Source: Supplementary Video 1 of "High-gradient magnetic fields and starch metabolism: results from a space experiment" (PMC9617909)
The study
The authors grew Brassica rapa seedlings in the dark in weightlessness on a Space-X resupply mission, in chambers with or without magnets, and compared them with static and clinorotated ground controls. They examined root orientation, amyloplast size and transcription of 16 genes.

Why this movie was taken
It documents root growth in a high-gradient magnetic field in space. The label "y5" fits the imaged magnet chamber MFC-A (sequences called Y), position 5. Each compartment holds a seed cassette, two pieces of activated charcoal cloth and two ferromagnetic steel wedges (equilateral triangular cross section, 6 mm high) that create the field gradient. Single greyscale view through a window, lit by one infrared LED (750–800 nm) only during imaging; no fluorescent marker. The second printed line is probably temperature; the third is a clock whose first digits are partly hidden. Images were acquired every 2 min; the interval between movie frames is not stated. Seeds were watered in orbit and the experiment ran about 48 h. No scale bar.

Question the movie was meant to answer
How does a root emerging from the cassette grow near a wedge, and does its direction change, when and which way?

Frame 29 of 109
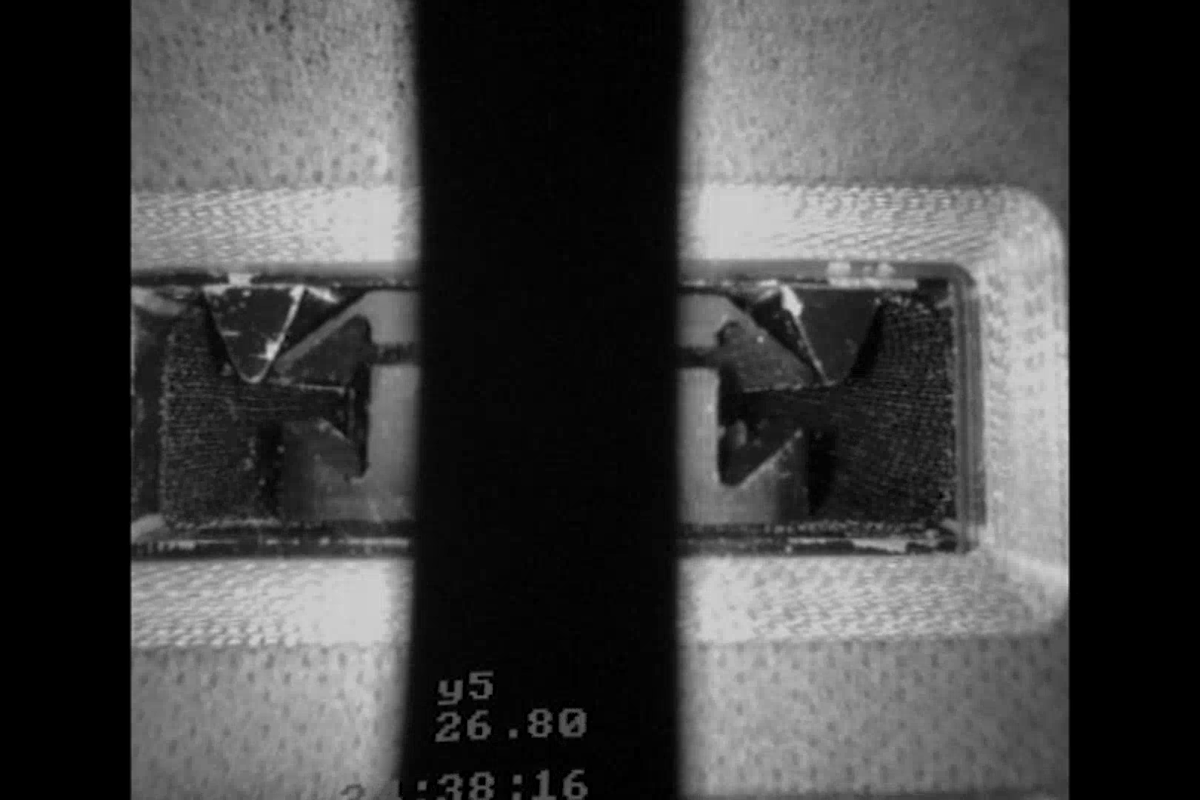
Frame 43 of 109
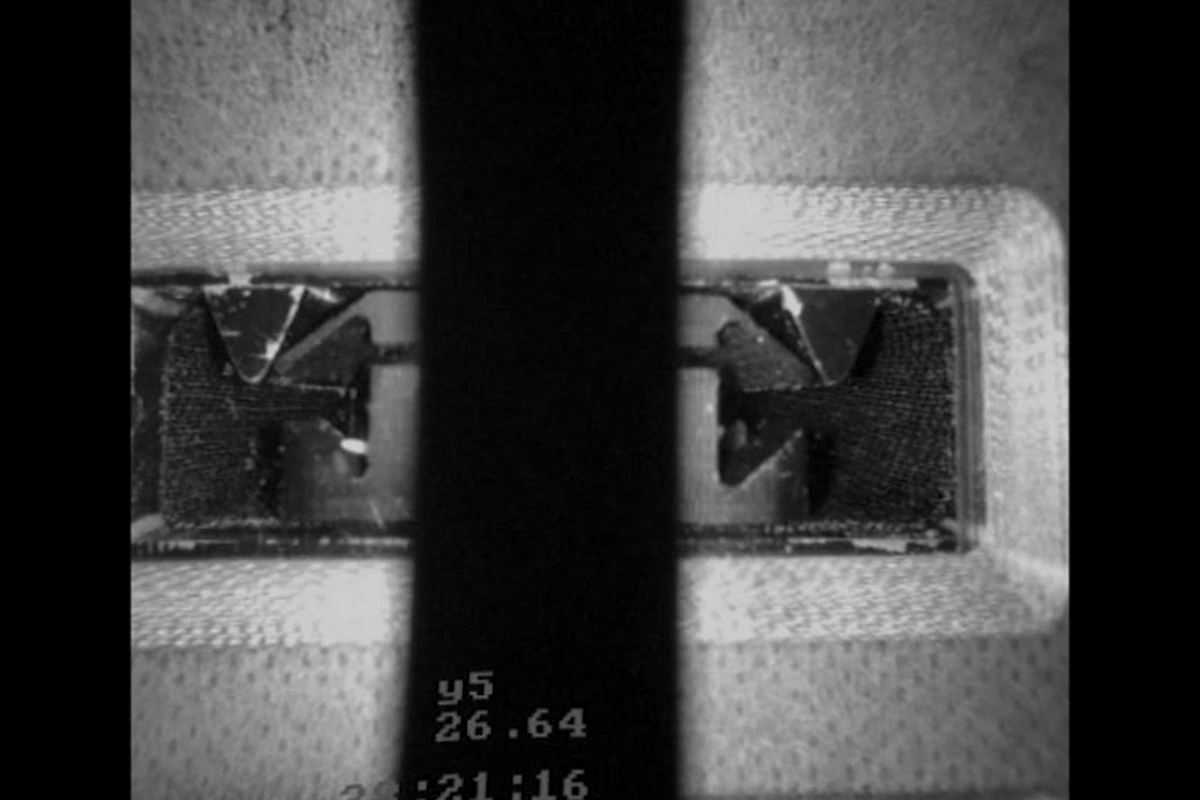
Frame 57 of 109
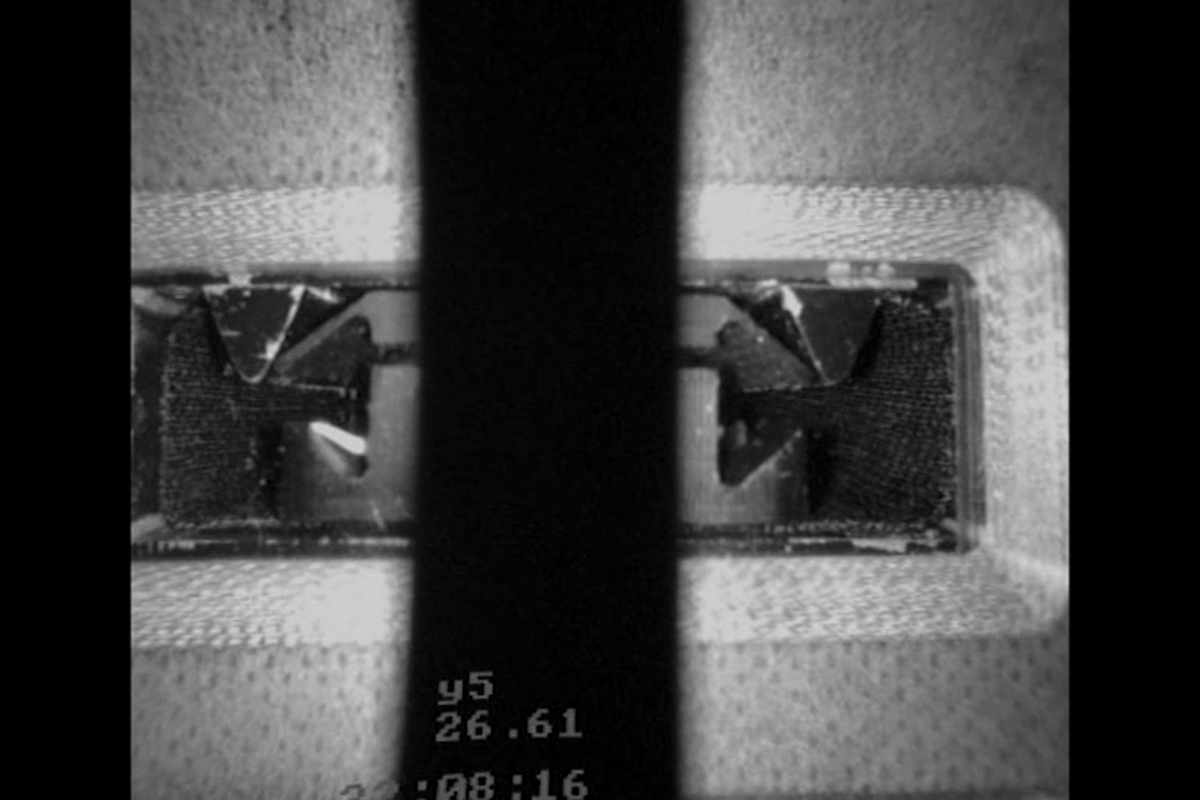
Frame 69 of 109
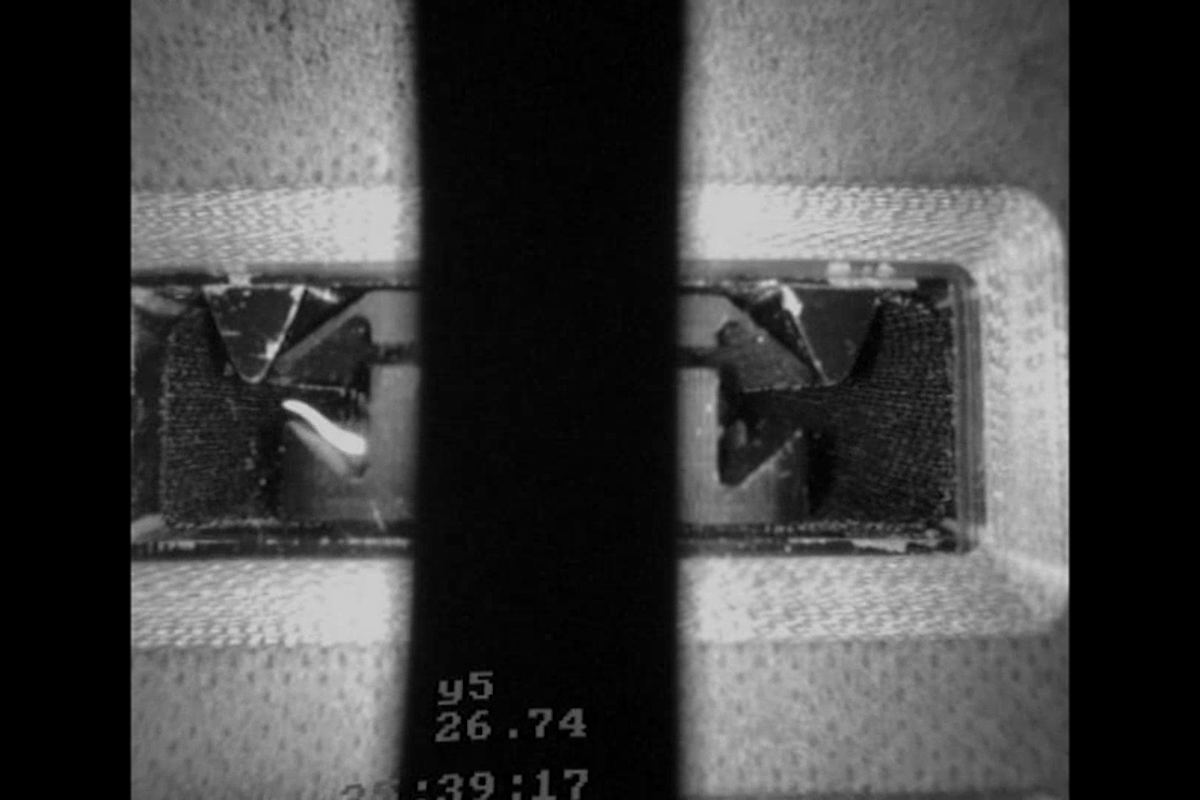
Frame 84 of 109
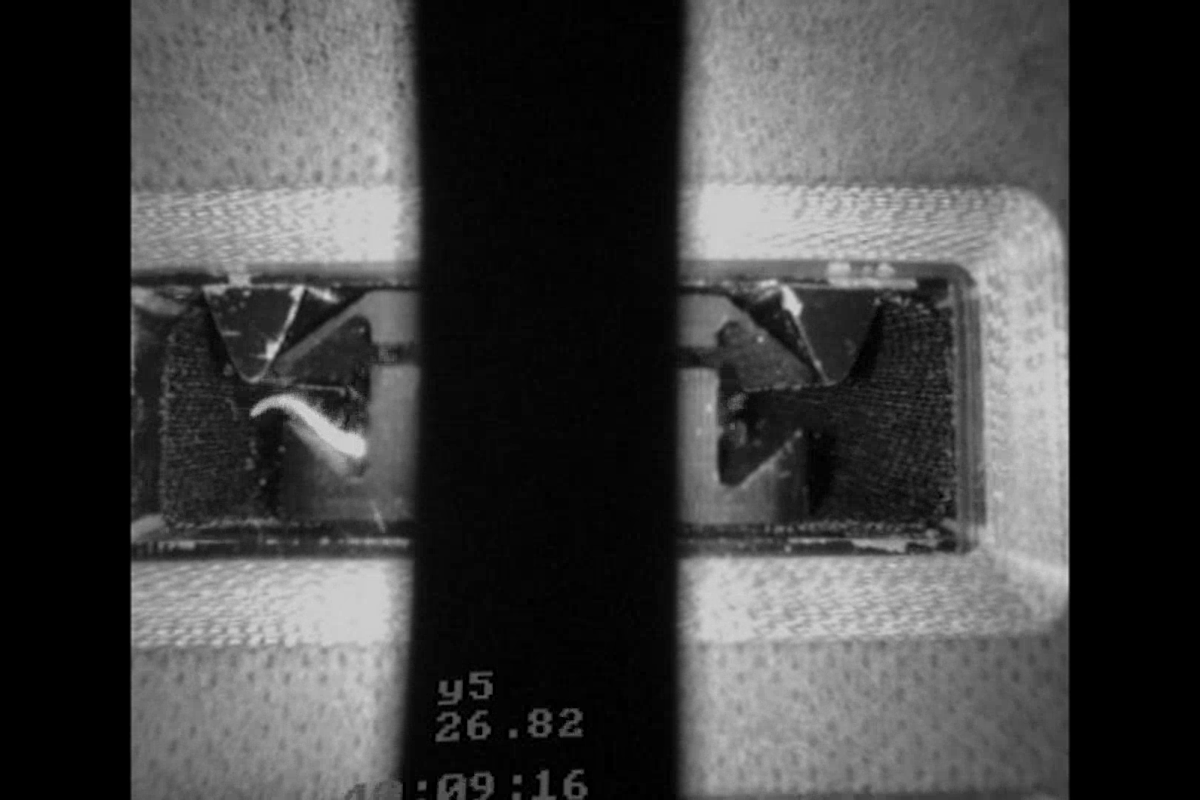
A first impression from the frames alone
The tilt toward the wedge looks like a tip sliding along the cassette slope. Seen: the root leaves the cassette wall just above the inner corner of the recess, whose lower side is an oblique face rising outward toward the wedge's side. From about frame 47, when the whole axis starts to tilt, the apex lies on or very near that face in projection, and it seems to follow it until about frame 65. The pale streak below the root, read as its reflection or shadow on the face, meets the root at the apex in frames 50-57 and separates toward the base. An object and its reflection or shadow on a surface meet where they touch. The middle of the root later reaches about 45 degrees, close to the slope of the face. Inference: the slope deflected the advancing tip and made the root pivot at its base. This would explain the approach to the wedge, which magnetic repulsion does not predict and the notes left open. It also means the root had touched a surface before its later turn.

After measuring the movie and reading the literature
Root slides along holder wall before turning away
In the one space movie published as evidence that a magnetic gradient bends roots, the root first met the slanted wall of its holder and its tip followed that wall toward the magnet wedge for about five hours, so about half of its approach to the wedge happened in contact with the wall.

Two limits come first. No magnet-free or static movie is available, so cause cannot be tested by removing field or slope. And the one other movie speaks against a general claim: in the clinorotated root y2 the reflection in the far slope stays apart from the root, yet that root tilts gradually toward its wedge (about 7 to 25 degrees) before turning away. What follows concerns one root.

That root, grown in orbit, leaves its cassette and approaches the steel wedge before the turn for which the movie was published. Repulsion of amyloplasts does not predict an approach. The first reader proposed that the tip slid along the oblique face of the cassette mouth.

The pixels support the contact. The pale streak is the root's reflection: mirroring the outline across one line reproduces it (r=0.91; best of 60 random lines 0.72). Fitted only to frames 39-44, while root and streak were apart, the face lies at 38.3 degrees. The visible left cassette edge gives 39-41.5 degrees, other edges 33-44. Tip height above the face falls steadily from 12.3 to 1.7 px over frames 39-47, then stays at 1.0-2.2 px to frame 63. At frames 47-49 the heading jumps from 5.8 (3.3-8.4) to 38.6 degrees (35.9-40.2) at unchanged speed, while the axis tilts only 11-24 degrees: the tip moves sideways along the wall as the root pivots near its base. This lasted about five hours by the visible clock. There was no snap-in, against capillary capture, and no drift. That the face caused this break is inferred from matching time and angle; whether the root was passively pushed or responded by growth is untested.

The larger claim, that sliding explains the approach, holds for about half of it: 26 of 51 px. The steepest climb, 62 degrees (57-65), comes at frames 67-72 after the tip left the face. The root already tilted about 10 degrees before contact, and mid-root tilt rises smoothly through departure. Growth-driven bending, the face's outer edge or root hairs could explain the rest.

The source paper describes no such contact and calls the video unambiguous evidence of magnetic curvature. Figs 1 and 2 were viewed; the supplementary cassette drawing could not be opened. Roots following inclined obstacles at constant speed are known on the ground (PMC7522252), and barrier bends may be active (PMC6972528) or passive (PMC5066484). So this is a known behaviour in an unreported place. Its use is as a caveat for this movie: the root had been in contact with a wall before its turn. Whether that shaped the turn is not shown.

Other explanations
(1) Projection only, no touch. For: single view; contact resolved only to 1-2 px. Against: reflection gap closes to blur for 16 frames while heading equals the face angle. About 5%.
(2) Autonomous bending toward the wedge (nutation or tropism) coinciding with contact. For: about 10 deg tilt before contact; smooth mid-root tilt through departure; y2 tilts without slope contact. Against: abrupt heading break at the contact frame to the face angle. About 15% as sole cause of the break; about 60% as contributor overall, especially after frame 66. Root body resting on the face's outer edge, or root hairs pushing, are alternatives for frames 67-72, untested.
(3) Attraction by the field. Against: the paper's physics predicts repulsion; change locked to contact. Under 3%; no magnet-free movie to test it.
(4) Capillary capture by a water film. Against: steady approach of about 1.3 px/frame, no snap-in. About 5% for onset; could hold the tip.
(5) Streak is shadow or diffuse glow. Against: bright and root-shaped under reflection. Under 3%.
(6) Touch-induced growth rather than passive pushing: undecided. Apical tilt stayed at 12-24 deg, below the face angle, so the apex kept pointing into the wall.

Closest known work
Nearest, PMC7522252 (opened, passages): wheat roots meeting obstacles at 0, 30 or 45 deg take the obstacle's angle, grow along it at unchanged rate, and recover afterwards. Same: heading set by the face, speed unchanged. Different: on the ground, in agar, several replicates. What is left as new is only where it happens: in this published space movie, during the hours before the turn credited to the field, n=1.
PMC6972528 (opened; commentary on Lee et al.): barrier bending in Arabidopsis uses auxin and begins within 20 min. Same: contact then bend. Different: mechanism shown there, not here.
PMC5066484 (opened, passages): poplar roots buckle passively against a plate. Same: passive option. Different: plate roughened against slip.
PMC9617909 (source, opened): same movie, contact not described.
Not opened, abstracts only: PMC3533921, PMC7064724 (surface skewing in microgravity), PMC12100457 (gradient fields and root curvature).

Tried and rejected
Shadow or diffuse glow: rejected. Drift: about 0.1 px. Threshold 140 outline gave false negative heights after frame 50 because streak and root merged; redone on the apical cap at 150-190. Base shift as cause of the late rise: base centre stays at about 445-446 px, frames 62-74. Apical tilt after frame 76 unreliable. Minimum streak distance after frame 43 is set by the mask, so it was not used for contact. y2 mirror fit is weak (r=0.76) and jitters about 2 px; its absolute heights are not used. Wedge-side contact in y2 could not be established. Cassette edge angles differ between the edges measured (33-44 deg), so the edge supports the angle only roughly; the reflection fit is the tighter estimate.

